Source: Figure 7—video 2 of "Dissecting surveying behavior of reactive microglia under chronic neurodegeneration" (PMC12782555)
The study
The authors infect Cx3cr1/EGFP mice (EGFP replaces part of Cx3cr1, so myeloid cells, including microglia, are green) with the mouse-adapted prion strain SSLOW. They cut acute slices of cerebral cortex and film how the green cells behave around neurons.

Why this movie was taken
It is part of the calcium imaging of infected slices. Green is EGFP; blue is Hoechst (nuclei; the paper uses it to locate neuronal nuclei); red is the calcium-sensitive dye Calbryte-590, loaded into the slice and not restricted to green cells. Single merged panel, 10X objective, from z-stacks of about 10 planes 2 µm apart, one frame every 5 min over 3 h. Scale bar 50 µm. The caption gives the advanced disease stage, but the figure legend says early clinical. A fixed dashed white circle marks a site the authors chose to highlight. The file looks like a screen recording: a player bar appears late, and its counter is playback time, not experiment time.

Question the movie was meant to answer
Where and when is calcium signal seen in the green cells, and how does it relate to what each cell is doing?

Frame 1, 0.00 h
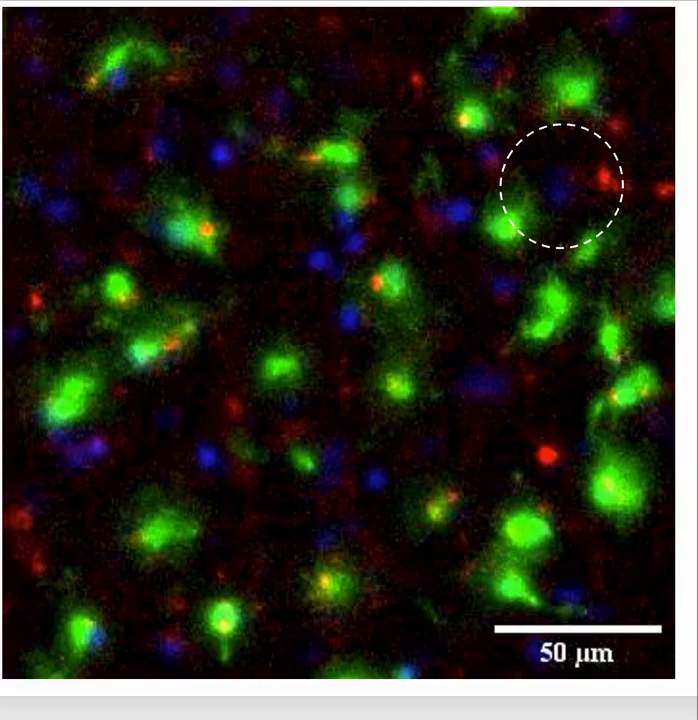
Microglia are the resident immune cells of the cortex. In healthy brain, they hold separate territories and survey with fine, branching processes while their cell bodies stay largely put. Neurons signal to them through nucleotides and CX3CL1, and some microglial receptors release calcium from internal stores, which can steer motility and engulfment. Chronic prion infection makes microglia reactive, and this experiment asks when and where calcium rises as they approach, contact or leave neurons.

The EGFP cells already look reactive: roughly thirty crowd a field about 200 µm wide, many rounded or elongated with few, stubby processes, although thin branches may be too faint to resolve at 10X. Several touch neighbours or lie against Hoechst-stained nuclei, some probably neuronal. Calbryte-590 is uneven, with small, off-centre bright spots in or against many EGFP cells and little signal in others. These spots could be local calcium elevations, but also dye held in organelles or a neighbouring cell overlapping in depth. Bright spots away from EGFP show that other cells or debris carry dye too.

At the circled site, a faint nucleus lies apart from an EGFP cell at the edge, with Calbryte-bright spots opposite. One frame cannot show whether any signal is changing, and five-minute sampling will miss transients lasting seconds.

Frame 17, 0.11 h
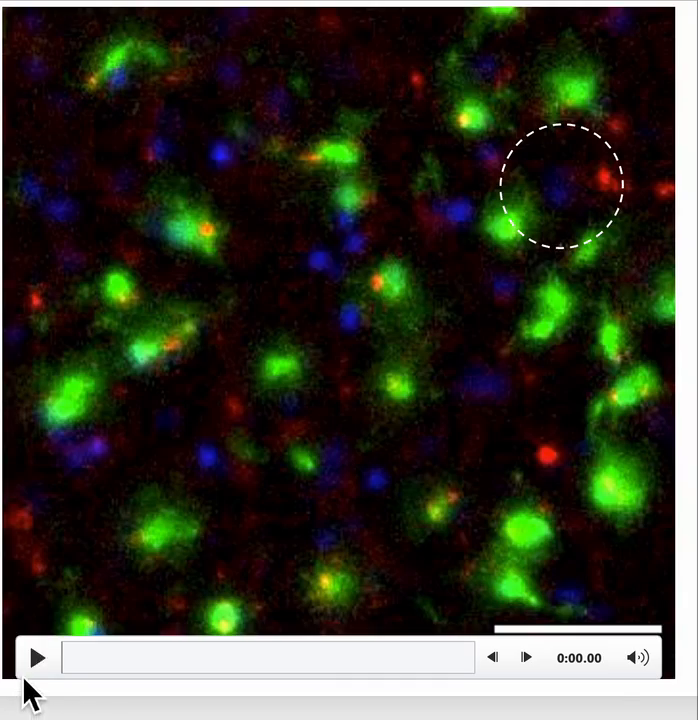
The microglia show no visible change: every EGFP cell keeps its outline and contacts, each Calbryte-590 spot stays in place at the same brightness, and the cell at the edge of the circled site has not moved toward the faint nucleus. This stillness probably says nothing about the cells. Even the grainy texture repeats, and the player counter reads 0:00.00, so the recording is most likely still holding its first time point and little or no experimental time has passed.

The unchanged Calbryte-590 spots therefore cannot be taken as sustained calcium elevations or as inert dye trapped in organelles, and the motionless cells cannot be called stationary. Choosing between these needs later time points that show whether the spots brighten, fade or travel with their cells.

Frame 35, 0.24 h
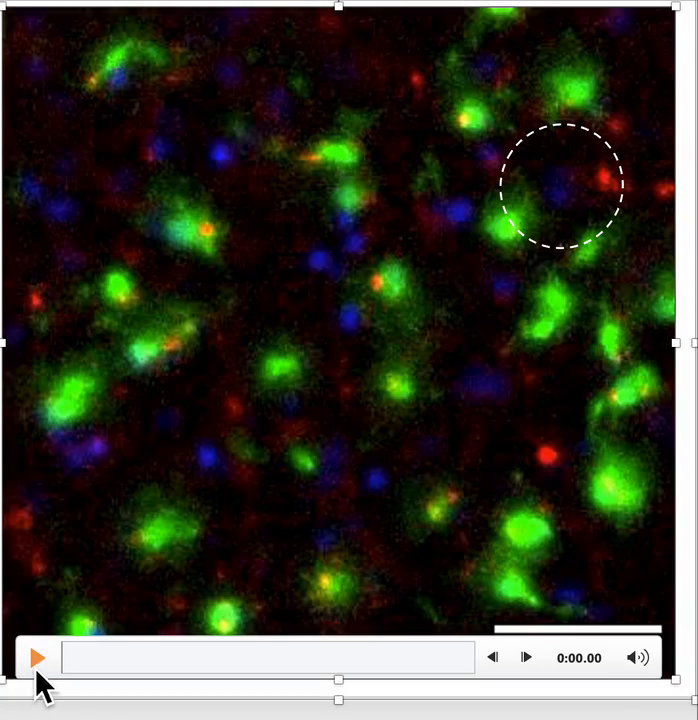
The microglia again show no change: each EGFP cell, its Calbryte-590 spots and its neighbouring nuclei match the previous view down to the grain, including the cell beside the circled site and the faint nucleus it has not reached. The player still reads 0:00.00 with playback apparently just being started, which strengthens the earlier reading that this is one held time point, not a quiet quarter-hour in the slice.

Everything so far therefore amounts to a single snapshot of the starting state. It shows which cells hold Calbryte-590 signal and which lie against nuclei, but says nothing about whether calcium is rising or falling, or whether any cell is approaching or leaving a neuron. The times labelled so far should not be used to judge how fast these cells move or signal.

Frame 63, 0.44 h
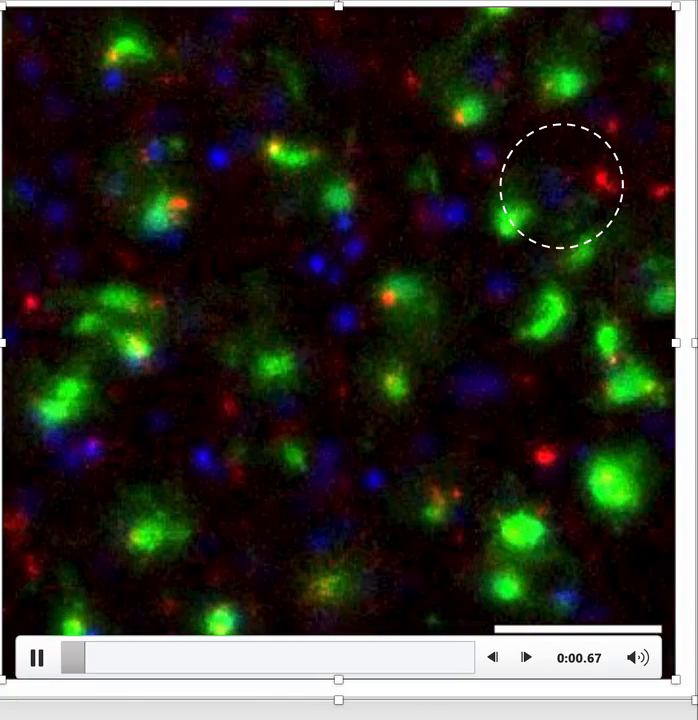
Playback has now started. Two steps of change, probably about 10 minutes of slice time, show that these reactive microglia are mobile, with bodies that travel while most Hoechst nuclei around them hold their arrangement. The elongated cell in the upper middle glides roughly 12 µm, leaving the EGFP cell it touched. Its Calbryte-590 spot stays at the leading end, where local calcium could be helping steer the cytoskeleton.

The large cell to its left also moves, but its spot sits on the side and trailing edge. The spots therefore travel with their cells, which makes chance overlap in depth less likely for these two, but they mark no consistent front. Dye in a displaced organelle or engulfed material remains possible.

Elsewhere, the arched cell at upper left draws in and separates from its nucleus, and a right-hand cell loses the process reaching its larger neighbour. The circled-site cell becomes more compact without reaching the faint nucleus.

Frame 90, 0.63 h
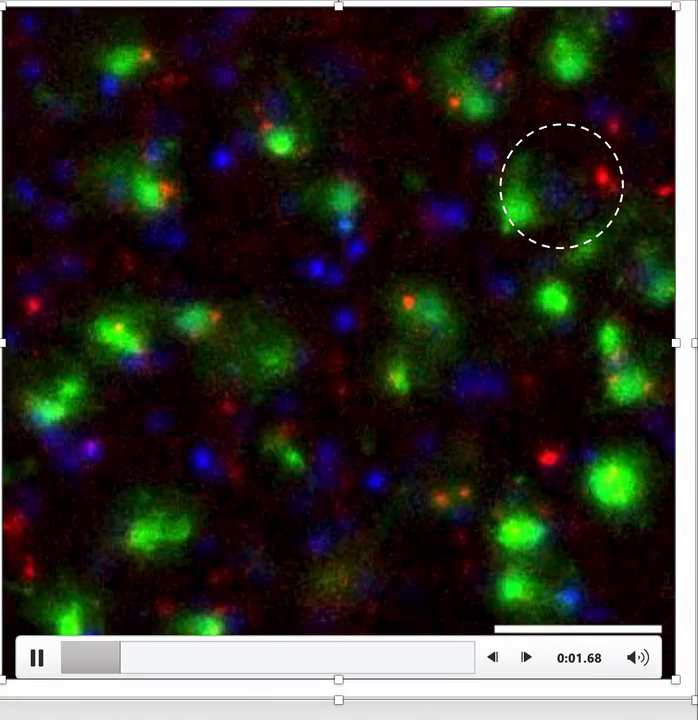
These microglia keep relocating and reshaping over three playback steps, about 15 minutes. In the mid-left cluster, one cell stretches out, pulls free and rounds up roughly 20 µm away, over 1 µm per minute, beside a neighbour whose EGFP has become broad and diffuse. Its Calbryte-590 spot leads throughout, compatible with local calcium organising the advancing edge. Yet the central cell shifts with its spot on the trailing side, which weakens any simple rule that calcium marks the front. The spots could instead be dye in organelles or cargo carried along.

The earlier glider has stopped and rounded. Its spot now lies on the side facing a nucleus and is only about half as strong as during the run, possibly because calcium falls as the cell settles, or because the spot sits deeper.

At the circled site, the edge cell reverses its compaction: its body enters the circle and EGFP extends along one side of the faint nucleus, possibly the start of wrapping. The weak Calbryte signal across its body falls by about half meanwhile, and the bright spot opposite stays put and separate, so this approach comes with no detectable sustained calcium rise.

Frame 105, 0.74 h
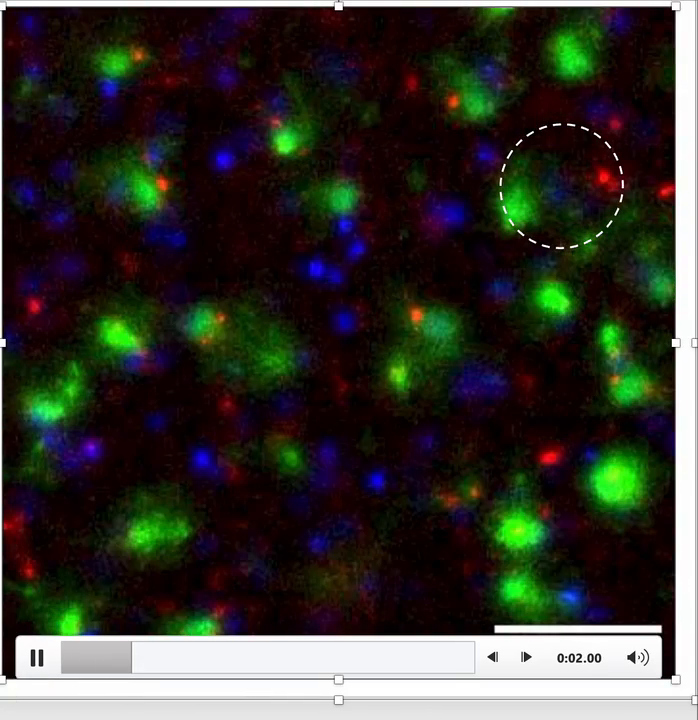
Over one playback step, about 5 minutes, the microglia keep adjusting their contacts, and some let go of cells they touched. The upper-middle EGFP cell, which had just reached over a small nucleus beside its body, draws back and leaves it clear, a touch lasting under about 10 minutes that looks like probing. No bright Calbryte-590 spot marks this cell before or after, so contact can apparently end without a sustained calcium rise, though a brief one could be missed.

The mid-left traveller slows to roughly half a micron per minute against its diffuse neighbour. Its leading spot persists and a smaller one appears along its side. The central cell shifts about 5 µm and rounds up, its spot still trailing, again arguing against a fixed front-end signal.

Calbryte-590 spots fade in a nearly stationary mid-left cell and in a smaller cell below that also dims and rounds. The first could be falling calcium; the second may partly be drift in depth.

At the circled site, EGFP reaches less far along the faint nucleus, so wrapping has not advanced.

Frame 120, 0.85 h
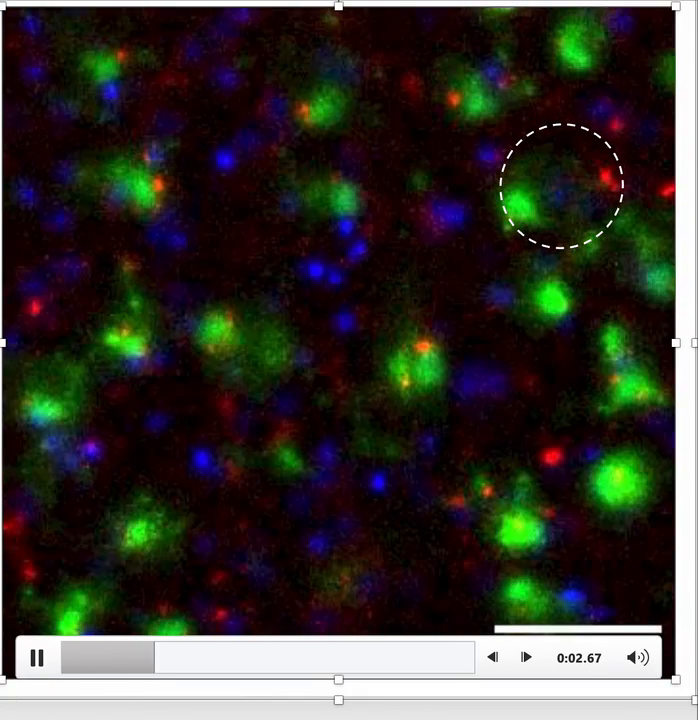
Two microglia make the largest moves over these two playback steps, about 10 minutes. The earlier glider leaves the nucleus it had stopped beside, stretching and then rounding up roughly 15 µm away. Its Calbryte-590 spot nearly doubles in strength, but stays on the face toward the nuclei it left, so it now trails, whereas it led the earlier run. This reversal within one cell argues against calcium reliably marking its front. The spot could be a calcium rise linked to departure or rear contraction, or an organelle or engulfed cargo that comes into better focus.

The central cell travels about 12 µm, faster in the second step, and ends pressed against its smaller EGFP neighbour, its spot still trailing. The weaker spot that the neighbour has carried since the start sharpens and brightens by roughly two-thirds as they meet, so contact between microglia may accompany a local calcium rise, though rounding or a change of depth could also concentrate the signal.

The mid-left traveller shifts little and its spot dims, while a nearby cell extends a process and shows new small spots. The circled-site cell compacts beside the faint nucleus with no clear spot, and wrapping has not advanced.

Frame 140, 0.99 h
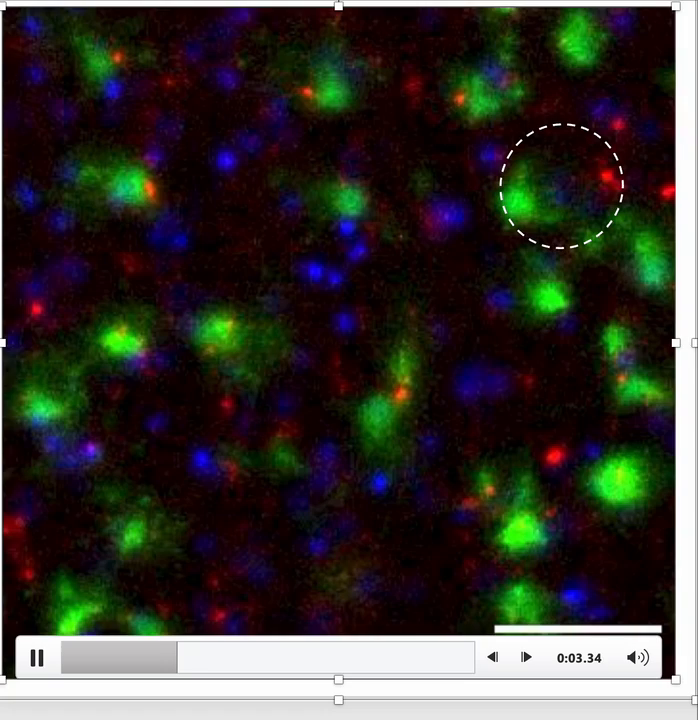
The central pair breaks out of its rounded contact into a long stream over about 10 minutes. One body advances roughly 15 to 20 µm and leaves a thin EGFP tail, faster in the second playback step. The bright Calbryte-590 spot goes with it and ends at the neck between body and tail, behind the moving body. Rear calcium that promotes contraction is possible, but so is organelle-bound dye or cargo dragged along. The neighbour's weaker spot cannot be separated while the bodies overlap, then a small one shows in the tail just behind the bright spot. The tail is therefore probably the neighbour, and its signal need not have ended with the contact.

In the left-hand cell, the spot strengthens by roughly 15% on one side while EGFP spreads the opposite way. The spot moves only about 3 µm and free spots elsewhere stay steady, making a modest local calcium rise plausible. The cell below it withdraws its new process within one step.

At upper right, EGFP curves farther around a nucleus, its spot facing away. The circled-site cell again extends along the faint nucleus without a clear spot, so its contact is fluctuating.

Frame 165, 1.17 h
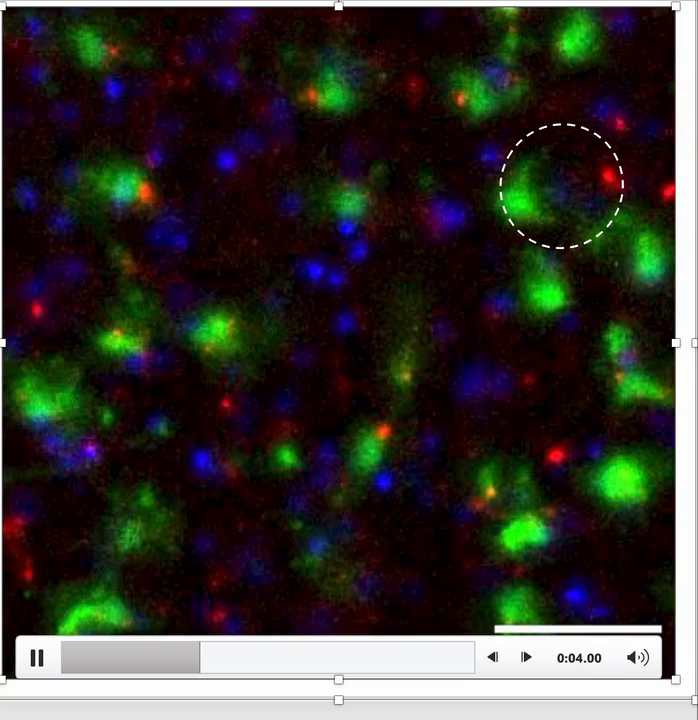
The central stream pulls into two parts over these two playback steps, about 10 minutes, joined at most by a thin EGFP strand. The leading body travels roughly 10 µm, slowing in the second step as it comes up against a nucleus. Its Calbryte-590 spot follows at the rear. The dim EGFP tail stays behind, and by the second step its own small spot is clear again, so it is probably the neighbour, which carried such a spot before they met. Persistent rear signal through separation and slowing fits carried organelles or cargo at least as well as calcium-driven contraction.

A mid-left microglia sends a thin process about 20 µm, mostly in the second step. The weak Calbryte spot at its tip was already there, so the process may have reached a target rather than raised calcium.

At upper left, a cell withdraws from its nucleus; its spot weakens slightly but stays within the range it has shown before, so this is no clear fall in calcium. The bottom-left cell curves into a continuous arc. The circled-site cell draws back its lower extension, still without a clear spot.

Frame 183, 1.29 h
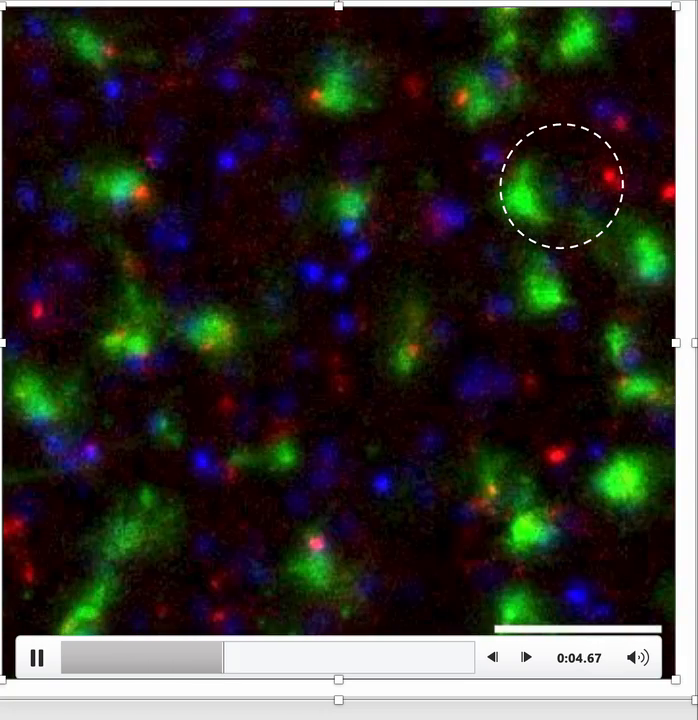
The central microglia makes its fastest run so far, passing the nucleus where it had slowed. Its Calbryte-590 spot moves about 17 µm in the first playback step and 23 µm in the second, roughly 3 to 5 µm per minute. The body first stretches, with the spot at its rear and a thin EGFP strand still running back to the cell left behind. It then seems to round up over a dim EGFP cell, with the spot now overlapping a nucleus. A bright rear spot throughout fits contraction pulling up the tail, but equally calcium dye held in cargo.

The cell left behind grows more compact and keeps its own spot, favouring a neighbour over a shed fragment.

A smaller microglia extends about 15 µm toward a weak Calbryte spot that was already there, and the bottom-left arc straightens toward its diffuse neighbour, both without a clear new calcium rise. The circled-site cell reshapes beside its nucleus, still without a clear spot.

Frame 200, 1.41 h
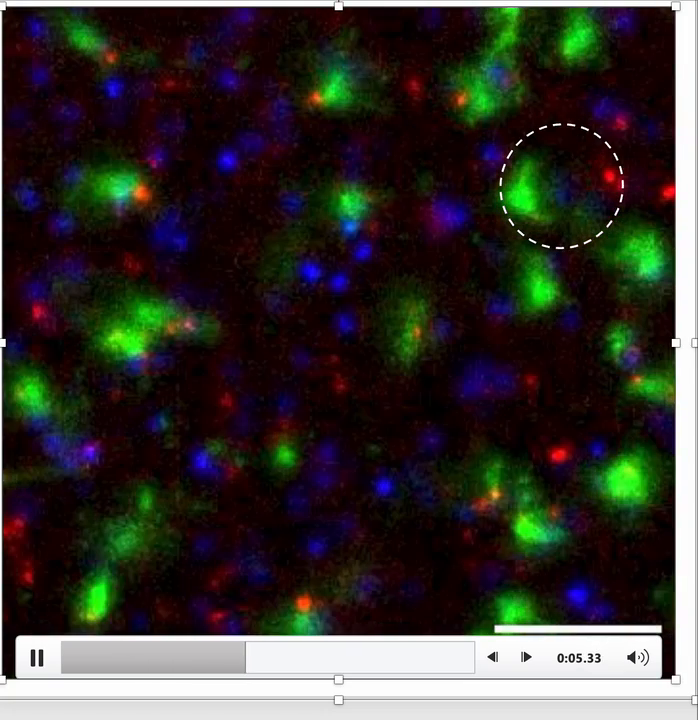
The central microglia keeps migrating but slows: its Calbryte-590 spot moves about 10 µm, then 8 µm, over these two playback steps (about 10 minutes). It passes the nucleus its spot had overlapped, leaving it clear, so the apparent rounding there was at most a brief pause. The spot still trails and keeps about the same total signal as speed falls, so it does not track speed. That favours carried organelles or cargo, though sustained rear calcium remains possible.

In the mid-left cluster, the traveller's rounded body gives way in the second step to EGFP merged with its neighbour, with spots along a faint tail. It has probably moved in, its spots now at the rear. That neighbour withdraws its thin process while the spot at its tip stays, strengthening the view that the signal belonged to a target. A smaller microglia likewise withdraws, its target spot remaining.

The bottom-left cell compacts away from its diffuse neighbour, and a Calbryte spot strengthens at its far pole, possibly a calcium rise during retraction. The circled-site cell barely changes shape, but a weak Calbryte spot is now just detectable at the base of its lower arm, beside the faint nucleus.

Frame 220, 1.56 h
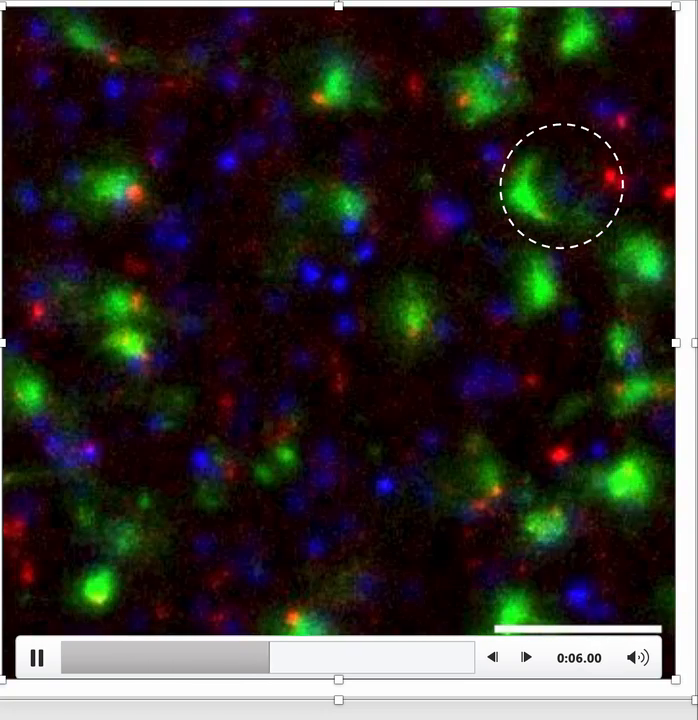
The microglia mostly reshape rather than travel over these two playback steps, about 10 minutes. In the mid-left cluster, the merged EGFP resolves into two rounded bodies in the first step, so the merger was probably close contact or overlap. The faint tail disappears and a Calbryte-590 spot now lies against the upper body. This fits the traveller pulling in its rear, by contraction that calcium could promote or by dragging spot-bearing cargo.

The central microglia, now at the lower edge of the field, keeps slowing: its spot moves only about 5 µm and stays bright, again uncoupled from speed. The bottom-left cell rounds up and its pole spot strengthens further.

In the second step, the upper-middle cell spreads toward a second nucleus and a small cell below the field's centre gains a rounded EGFP lobe, a protrusion or an arriving neighbour; neither shows a clear new spot.

The circled-site cell sharpens into a crescent facing the faint nucleus. A weak Calbryte spot brightens in its lower arm, far dimmer than the migrating cells' spots, so partial wrapping may involve a small local calcium rise. Dim EGFP beyond that arm lies partly beside a second faint nucleus, so it could belong to another cell.

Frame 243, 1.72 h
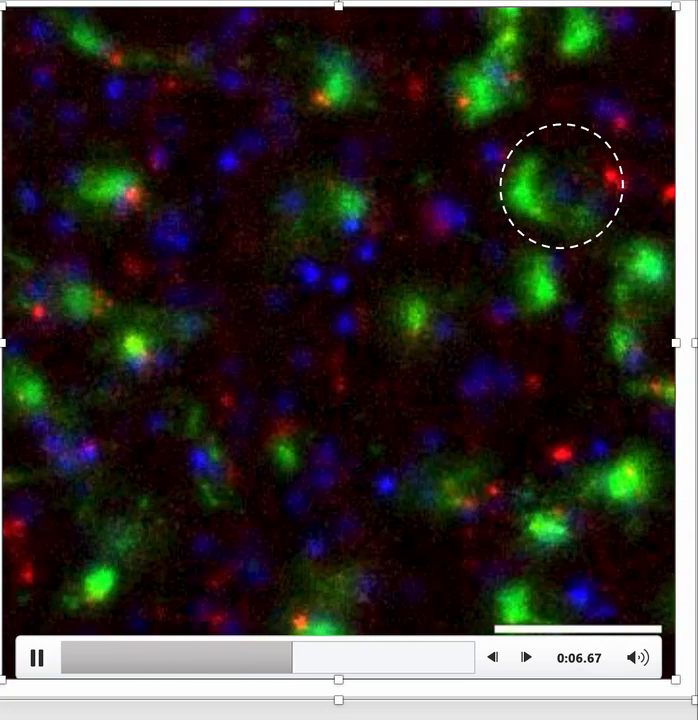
Two microglia set off during these two playback steps, about 10 minutes, each with its Calbryte-590 spot behind it. In the mid-left cluster, the upper body leaves its partner, slowly in the first step and about 8 µm in the second, while its spot keeps pace at about 5 µm per step. At the right edge, another cell leaves the field, its spot speeding up and finishing between the body and a thin EGFP tail. Rear signal that keeps close to the body fits contraction, which calcium could promote, but also carried cargo.

In the lower-right diffuse cell, EGFP draws away from a bright spot that stays put. A dimmer Calbryte arc along the cell's lower rim still leads toward it, so the spot may sit in a process too thin to see, or belong to another cell.

The rounded lobe below centre disappears, while a neighbouring cell stretches along a nucleus without a clear new spot. The central migrator almost stops, its spot still bright.

At the circled site, EGFP fills in along the faint nucleus's lower side. This probably advances the wrapping, although part of it gathers beside the second nucleus and could be a neighbour. The weak Calbryte spot in the lower arm persists, dimmer.

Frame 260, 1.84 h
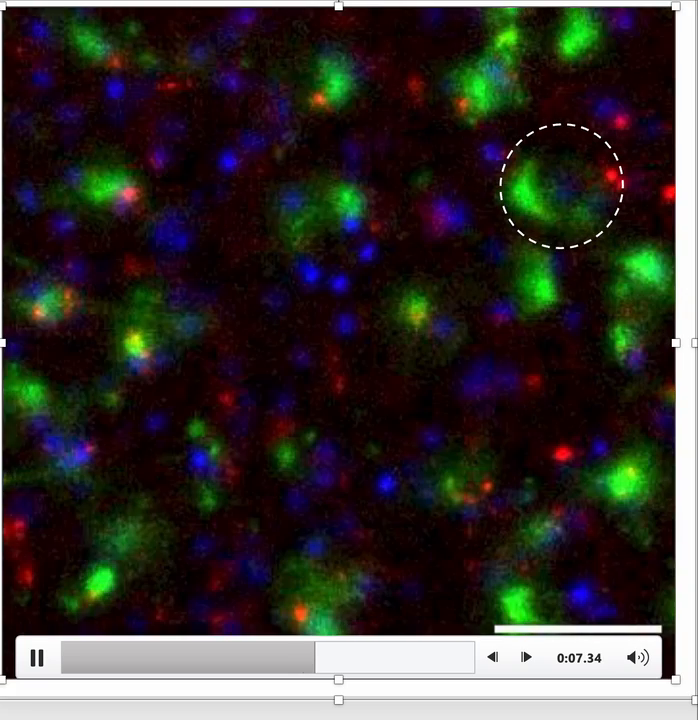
Several microglia finish short moves over these two playback steps, about 10 minutes, and change their contacts. The mid-left traveller moves about 8 µm, mostly in the first step, with its Calbryte-590 spot still at the rear. It stops over a second bright spot that was already there, so the Calbryte signal now on both sides need not be a new calcium rise. The stationary spot may mark a target.

Its former partner spreads upward, and the central field cell rounds up; their Calbryte signal looks slightly stronger, possibly rising calcium, although fading EGFP would also reveal it.

In the lower-right diffuse cell, Calbryte still follows the lower rim in an arc toward the bright spot, favouring a spot that belongs to this cell. Nearby, a bright cell dims and stretches in the second step, by flattening or leaving focus.

The upper-middle cell's EGFP strengthens in its extension toward the second nucleus, without a clear spot. At the circled site, partial wrapping holds but does not close. The weak Calbryte spot in the crescent's lower arm brightens in the first step and dims again in the second, at the same place, a small fluctuation compatible with changing local calcium.

